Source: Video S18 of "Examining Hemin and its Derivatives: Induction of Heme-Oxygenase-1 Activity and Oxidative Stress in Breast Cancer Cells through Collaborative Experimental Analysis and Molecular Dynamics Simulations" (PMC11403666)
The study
The authors treat cultured MDA-MB-231 triple-negative breast cancer cells with hemin or one of two conjugates, hemin-tyrosine (H-Tyros) or hemin-styrene (H-Styr), and examine migration, heme oxygenase-1, apoptosis markers, mitochondrial function and intracellular reactive oxygen species (ROS).

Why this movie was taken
It is one of a set comparing intracellular ROS in untreated cells and cells given 2, 4 or 8 µM of each compound. Here the cells were loaded with 25 µM DCF-DA for 45 min, washed, then given 8 µM H-Styr in medium without serum or phenol red. Green is DCF fluorescence, which reports intracellular ROS; the grey image is presumably phase contrast (not stated). Single panel, IncuCyte live-cell imager, one image per hour; the printed clock runs from 0d 0h 0m to 1d 0h 0m. Field 0.75 x 0.75 mm; scale bar 400 µm.

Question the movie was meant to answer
Does the green ROS signal in cells given 8 µM H-Styr change over 24 h, and if so how and when?

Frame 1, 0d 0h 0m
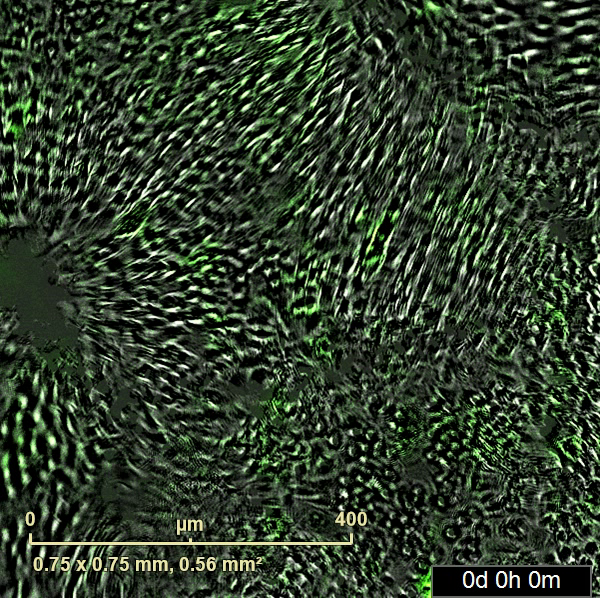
These are MDA-MB-231 cells, a triple-negative breast cancer line whose mitochondria and oxidases continually make ROS while glutathione, catalase and peroxidases clear them. Their esterases trim DCF-DA to DCFH, which is largely retained until oxidants convert it to fluorescent DCF. DCF therefore accumulates as a record of oxidation, limited by the preloaded pool, leakage and bleaching. H-Styr adds a heme-derived compound. In other work, free heme drives peroxide chemistry and lipid oxidation, but it also relieves BACH1 repression of heme oxygenase-1, which breaks heme into biliverdin, carbon monoxide and iron. The experiment asks which influence dominates over 24 h. Serum-free medium probably leaves more compound free to enter, as there is no added albumin or hemopexin to bind it.

At time zero, the cells already give a weak, uneven DCF signal, with brighter patches scattered through a dim field. This probably reflects basal oxidation and uneven dye loading, since H-Styr has had little time to act, though heme can also oxidise DCFH directly. Individual cells cannot be identified with confidence: the radiating streaks suggest optical distortion, perhaps condensation or defocus, so neither cell alignment nor the blank area should be read as biology. This frame is thus only a rough baseline.

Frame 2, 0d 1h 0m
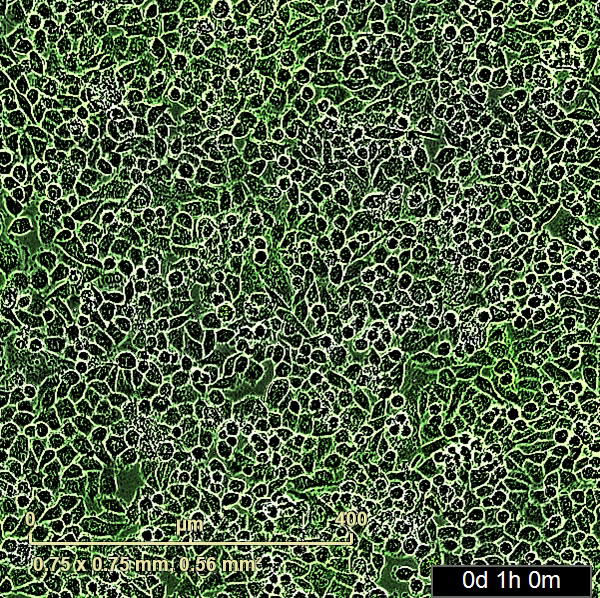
At one hour under H-Styr, the cells form a nearly confluent, largely intact layer. Polygonal and spindle-shaped cells remain spread against their neighbours, so there has been no wholesale detachment. Many others are rounded, singly or in clusters, and some patches look granular. Crowding, division, washing and serum withdrawal could each round cells this early, so rounding alone does not show H-Styr toxicity. Cells now fill the region that looked blank at time zero, which supports an optical cause for that gap and the streaks.

DCF is weak and fairly even across the layer, with slightly stronger signal in one patch of elongated cells and in an occasional rounded, speckled cell. No strong oxidative burst is evident. Similar haze in the cell-free gaps suggests that some signal is leaked dye or background. Because the optics changed so much, the shift from patchy to diffuse DCF cannot be read as a ROS change; this frame is the better early reference.

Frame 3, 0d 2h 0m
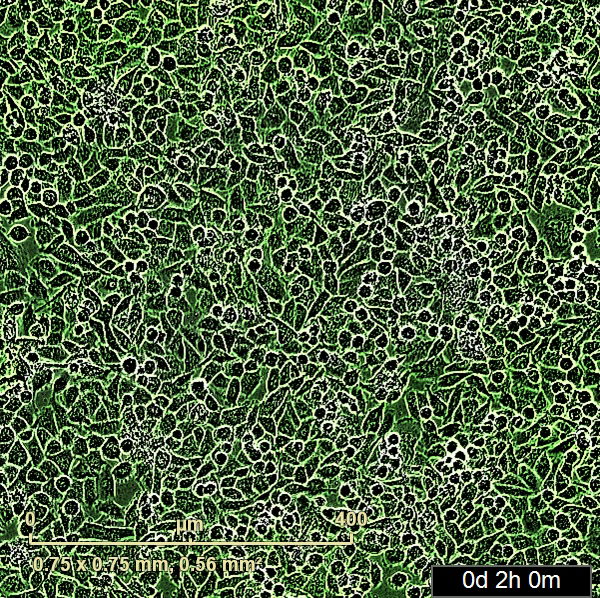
The MDA-MB-231 cells are flattening and spreading rather than collapsing. Compared with an hour ago, fewer are rounded and more are polygonal or spindle-shaped, especially through the middle of the layer. Beside a gap on one flank, a broad, thin, granular cell now covers ground that was partly bare. The cells are probably rebuilding integrin adhesions and pushing out actin-driven lamellipodia after the wash and medium change, although some loose round cells may simply have drifted off and others may have finished dividing. This favours handling over H-Styr toxicity as the cause of much of the early rounding, but clusters of round cells and granular patches persist.

DCF has begun a small rise across the layer, about 10% above the one-hour level. The brighter patch of elongated cells no longer stands out because it holds its signal while dimmer areas catch up, so ROS need not be falling there. Basal oxidation, direct oxidation of DCFH by heme or a slow settling of the dye could each give so small a step.

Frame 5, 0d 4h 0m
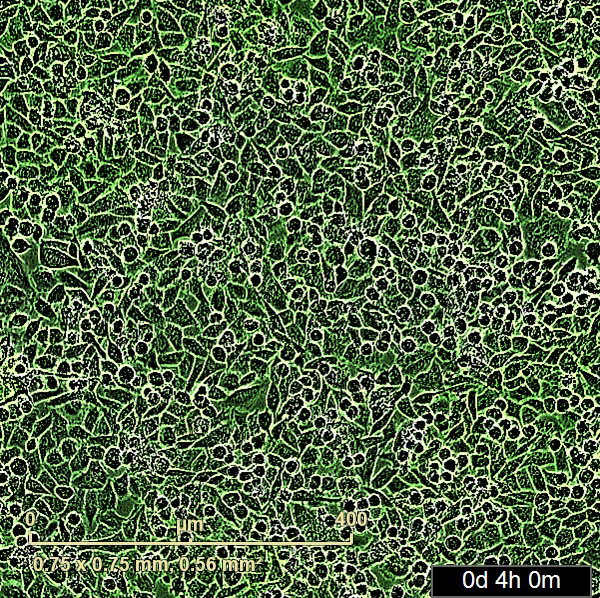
The layer is no longer simply spreading out. Most MDA-MB-231 cells remain attached and polygonal or spindle-shaped, and flattening seems to continue to three hours, but rounded cells are again common by four hours, particularly on the flank with the gap and in the clusters below it. This weakens my view that the rounding was mostly a handling effect that would fade. Some cells may be losing adhesion through serum withdrawal, crowding or early H-Styr stress; others may be rounding for mitosis, and hourly images cannot separate these. The broad granular cell beside the gap still holds its ground, so adhesion is not failing everywhere.

DCF builds a little at each hour and is now about a fifth above its one-hour level, in all regions of the layer. DCFH is therefore being oxidised slowly and steadily rather than in a burst. Glutathione and peroxidases may be limiting heme-driven oxidation, but the bare ground glows too, so some of the gain may come from dye outside the cells.

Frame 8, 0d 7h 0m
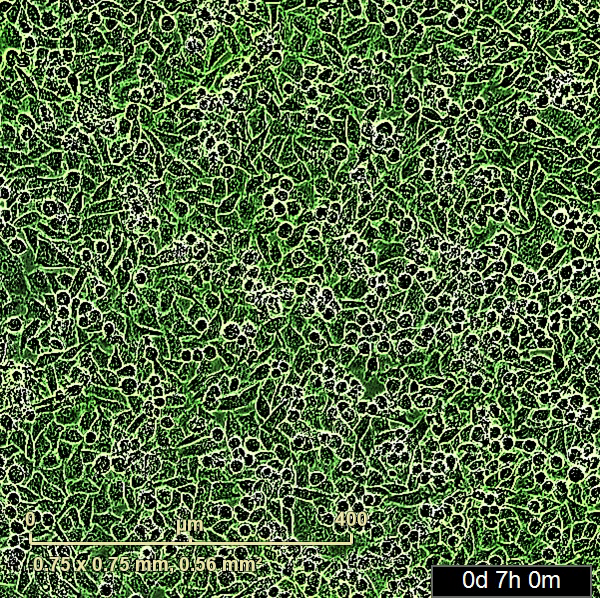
The monolayer is remodelling without breaking down. MDA-MB-231 cells progressively closed the gap beside the broad granular cell, which is covered by seven hours, while a smaller gap has opened among rounded cells nearer the middle. Bare ground across the layer is at its lowest at about six to seven hours. Cells are therefore still crawling and spreading, which needs working actin and ATP supply, so 8 µM H-Styr has not visibly stopped adhesion or migration across the layer. Round cells remain common, but their clusters loosen and re-form in different places rather than spreading outward. Such turnover fits a mix of division, crowding and loosely attached cells at least as well as steadily advancing toxicity, although cells cannot be followed individually at this density, and some may be dying.

DCF stepped up between four and five hours and has since held level, about a third above its one-hour value. The gain is spread over the layer, so it reports a real, slow increase in oxidised dye, whether oxidants or heme itself converted the DCFH. Heme oxygenase-1 could be induced by now, as hemin does in other breast cancer cells (PMC7353851), but nothing here reports it.

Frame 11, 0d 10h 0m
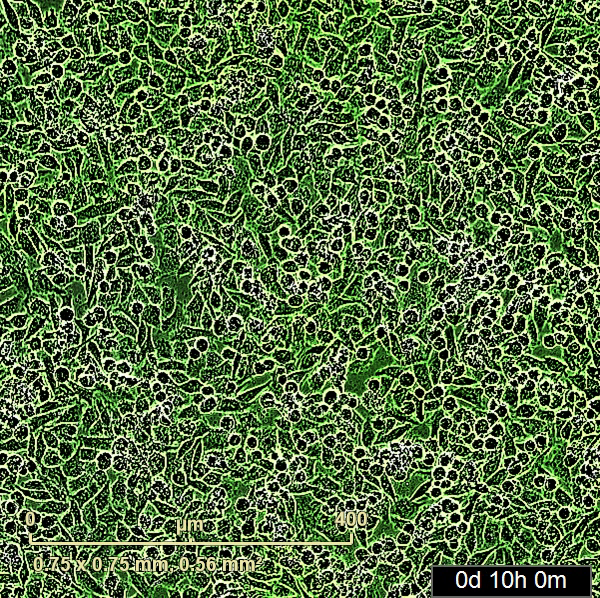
The MDA-MB-231 layer is beginning to open up, with cells now uncovering ground faster than neighbours refill it. Bare patches reappeared near the flank by eight hours and left of centre by nine. By ten hours the gap among rounded cells nearer the middle, which had narrowed in between, is larger than at seven hours, and bare ground overall has roughly doubled. Bordering cells are often slender or rounded, so actomyosin tension and weaker adhesion are probably drawing them together. Ordinary crawling, or loss of cells by detachment, could also expose this ground. Most cells remain attached and spread, so this is loosening rather than collapse, and it makes the balanced turnover I described at seven hours look less secure.

DCF keeps climbing gradually and is nearly half again its one-hour level. The gaps glow about as much as the cells, so leaked dye or oxidation outside the cells probably contributes. In two companion movies of the set, unlabelled but probably including untreated cells, DCF is nearly flat and bare ground shrinks over these hours. This makes serum withdrawal alone a weaker explanation, although those layers start less crowded.

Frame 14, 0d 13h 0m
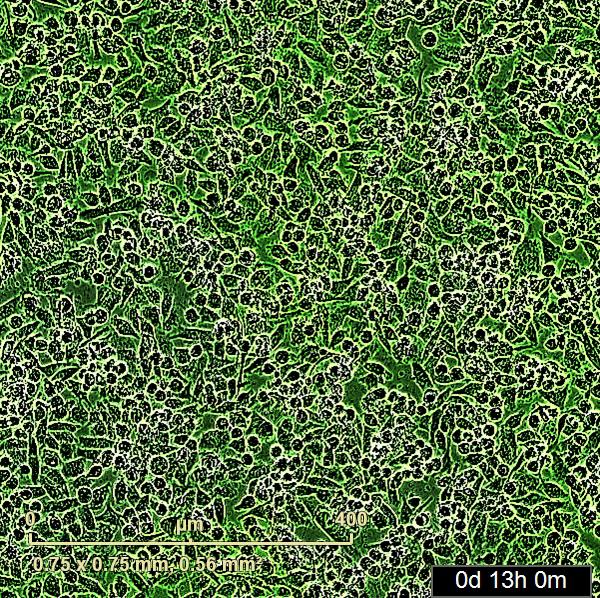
The MDA-MB-231 layer keeps loosening, and its openings now persist rather than being refilled each hour. The gap near the middle stays open throughout and has broadened by 13 h, a pair of gaps on the flank opposite the early one is open by 11 h and remains, and another has opened near one edge around a lone round cell. Bare ground has about doubled since 10 h, to roughly 3% of the layer. Surrounding cells are more often rounded or granular, so they are probably losing spread area as adhesions weaken and actomyosin tension pulls them in. Small ring-like specks in some gaps could be shed vesicles or cell fragments, but no cell is clearly seen fragmenting. Spindle-shaped cells still span much of the layer, so many remain adherent.

DCF pauses from 10 to 12 h, then steps up at 13 h to about 60% above its one-hour level. The rise is uneven but widespread, which favours slow oxidation over an early burst. The bare ground has brightened with the cells, so the signal cannot be placed inside them. Heme chemistry may be oxidising DCFH in the cells, DCFH that has leaked into the medium, or both.

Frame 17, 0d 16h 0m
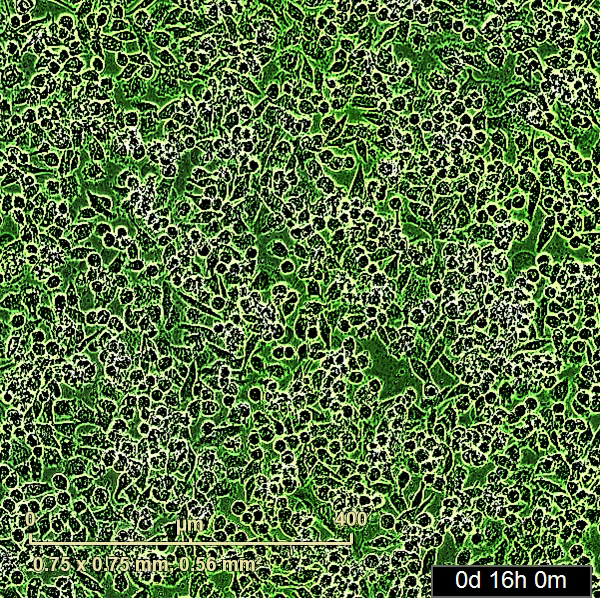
The MDA-MB-231 layer keeps retracting, and one opening formed quickly: spread cells beside the flank gap covered much of that ground at 13 h, but by 14 h it is broadly bare. It is partly narrowed by 16 h, as spindle cells still reach into it, so some motility survives. The middle gap widens overall, and more neighbouring cells are rounded or granular. A round cell trailing a thin stalk fits adhesion loss with a retraction fibre left behind. In the flank gap, a faint arc surrounds a round cell at 15 h and by 16 h bounds a low dome with fine granules. A very thin lamella spread from a cell is probably the better reading, although a swollen bleb, which would suggest membrane failure, is not excluded.

DCF keeps most of its 13 h step and edges to about two-thirds above the one-hour level by 16 h. Loosening and oxidised dye are therefore both increasing, but their shared timing does not show that one causes the other. The gaps remain as bright as the cells, so the location of the oxidation is still unresolved.

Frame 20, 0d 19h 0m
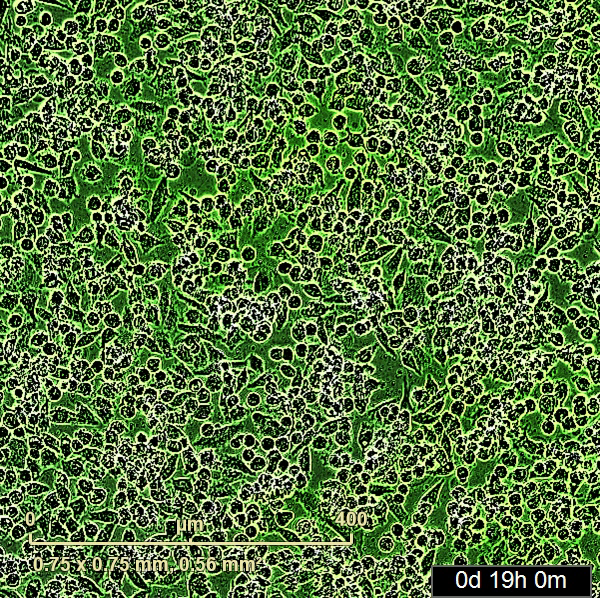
MDA-MB-231 cells keep trading spread area for rounded, separate bodies, and the layer now opens in many places at once. A gap in the flank opposite the early one widens by 17 h and stays open, and smaller gaps appear among round cells elsewhere by 19 h, when bare ground reaches about 7%. Meanwhile, a thin cell process extends into the middle gap and spindle cells break up the flank gap. Surviving cells can therefore still protrude, but their crawling moves bare ground around more than it repairs it.

The dome persists through 18 h and is a flat, finely granular sheet by 19 h. Apoptotic blebs usually cycle within minutes, so its hours-long life and granular texture favour a thin lamella over a swollen dying cell.

DCF is steady at 17 h, then climbs through 18 h to about 80% above its one-hour level at 19 h. The strongest gain is among the rounded cells above the middle, but other regions rise too, so oxidised dye is accumulating across the layer. The ground between those cells glows as well, so leaked dye or oxidation in the medium may produce the bright patch as readily as local ROS in stressed cells.

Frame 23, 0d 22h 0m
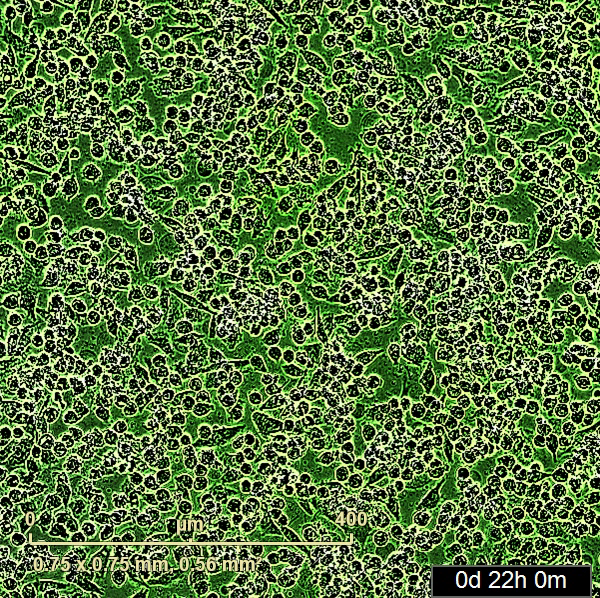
The MDA-MB-231 layer continues to draw into clusters of rounded, granular cells, exposing larger patches of ground between them. The opening above the middle gains a broad bare centre by 21 h and keeps it at 22 h, where several round cells sat at 19 h; they may have moved or detached. Gaps on the early flank lengthen and join, and one at the opposite edge widens, yet a neighbouring gap narrows and cells fill another near the middle. Contraction and weakening adhesion therefore seem to dominate, while some cells still move. Spindle cells persist, so death is not uniform, and no cell is clearly seen lysing.

DCF has stopped rising: it peaks at 19–20 h and is only slightly lower by 22 h. The region above the middle dips from its peak but remains brighter than at 17–18 h, so its earlier gain largely persists. DCF oxidation is not readily reversed, so a plateau fits a nearly used-up DCFH pool, or slow formation now balanced by bleaching and dye loss, better than ROS clearance.

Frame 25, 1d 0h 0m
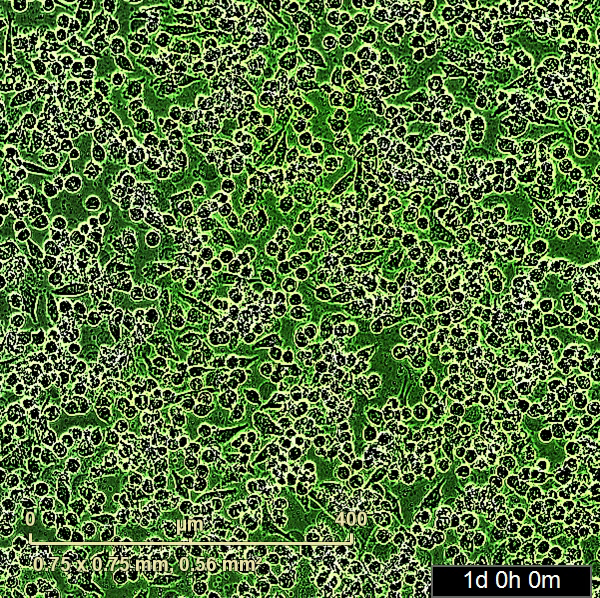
By 24 h the MDA-MB-231 layer is open and clustered, but much of it is still attached. The bare centre above the middle stays open at 23 h, then a string of round cells divides it by 24 h. Because these cells do not visibly spread, they are probably loosely held and shifting or being pushed by neighbours, rather than repairing the gap. Two slender cells keep their places at its lower edge, so some adhesion survives. The middle gap persists with thin processes inside it, while the early flank's gaps are only partly refilled. Bare ground is now about 8%, against less than 1% at six to seven hours.

DCF holds its plateau through 23–24 h, about 1.8 times its one-hour level, with no renewed rise of note around the upper opening. Over 24 h the cells thus show a sustained, gradual increase in oxidised dye without a burst. The bare ground brightened in step, so intracellular ROS cannot be separated from leaked dye oxidised outside, perhaps by H-Styr itself. H-Styr could also injure cells through oxidation that this assay misses.

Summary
MDA-MB-231 cells balance ROS production against glutathione, catalase and peroxidases, and DCF accumulates where oxidants convert the preloaded DCFH. H-Styr could add heme-driven oxidation. In colon cells hemin raises ROS and heme oxygenase-1 limits it (PMC7511955); this movie reports neither heme nor that enzyme.

The time-zero frame is optically unreliable. At 1 h the cells form a nearly confluent layer with many rounded members; they flatten to about 3 h, and rounding is common again at 4 h. Cells close one flank gap by 7 h, when bare ground is below 1%, so crawling and adhesion still work. From 8–10 h bare ground reappears, by 13 h openings persist at about 3%, and by 24 h it reaches about 8% as the layer draws into rounded, granular clusters, although spindle cells remain attached. Weakening adhesion and actomyosin contraction probably drive this; detachment or death may contribute. DCF rises gradually alongside, then levels off.

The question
Yes, DCF rises. From 1 h the displayed signal gains about a fifth by 4 h, a third by 5–7 h, nearly half by 10 h and 60% by 13 h, then reaches about 1.8 times its 1 h level at 19–20 h and plateaus to 24 h. There is no sharp burst; compare 1, 10, 13 and 19 h. The brightest patch, above the middle from 18–19 h, dips slightly but lasts. The time-zero frame cannot serve as baseline.

Companion movies carry no treatment labels. In the set's first two, probably including untreated cells, DCF ends near its 1 h level and gaps shrink. In two that file order suggests are lower H-Styr doses, DCF rises about 1.6- and 1.7-fold and gaps grow. A treatment effect is therefore likely, but unlabelled single fields with different starting densities cannot prove it. The gaps brighten with the cells, so the rise cannot be placed wholly inside them.

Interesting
First, where does the oxidation occur? Bare ground brightens as much as the cells. Hepatocytes can lose about half their DCF within 20 min (PMC8147027), so DCFH or DCF may leak and H-Styr may oxidise the probe in the medium; out-of-focus light may add. I am confident of the shared rise, not its origin. H-Styr with DCFH but no cells, medium exchange and a better-retained probe would separate these.

Second, loosening and DCF increase together after about 8 h, but DCF starts first, by 2–5 h, while gaps are still closing. In one unlabelled companion DCF rises about 1.5-fold while gaps shrink, so oxidised dye need not bring loosening. Spindle cells also stay spread beside rounded clusters, perhaps because they differ in heme uptake or heme oxygenase-1. A death dye, a lipid-peroxidation probe and rescue with N-acetylcysteine or ferrostatin-1 would test the link.

Third, an arc forms around a round cell in the flank gap at 15 h, encloses a finely granular dome by 16 h and remains as a flat sheet to 21 h. Its life and texture favour a thin lamella over a swollen bleb; my confidence is moderate. Minute-scale imaging with labelled actin, annexin V and propidium iodide would distinguish them.

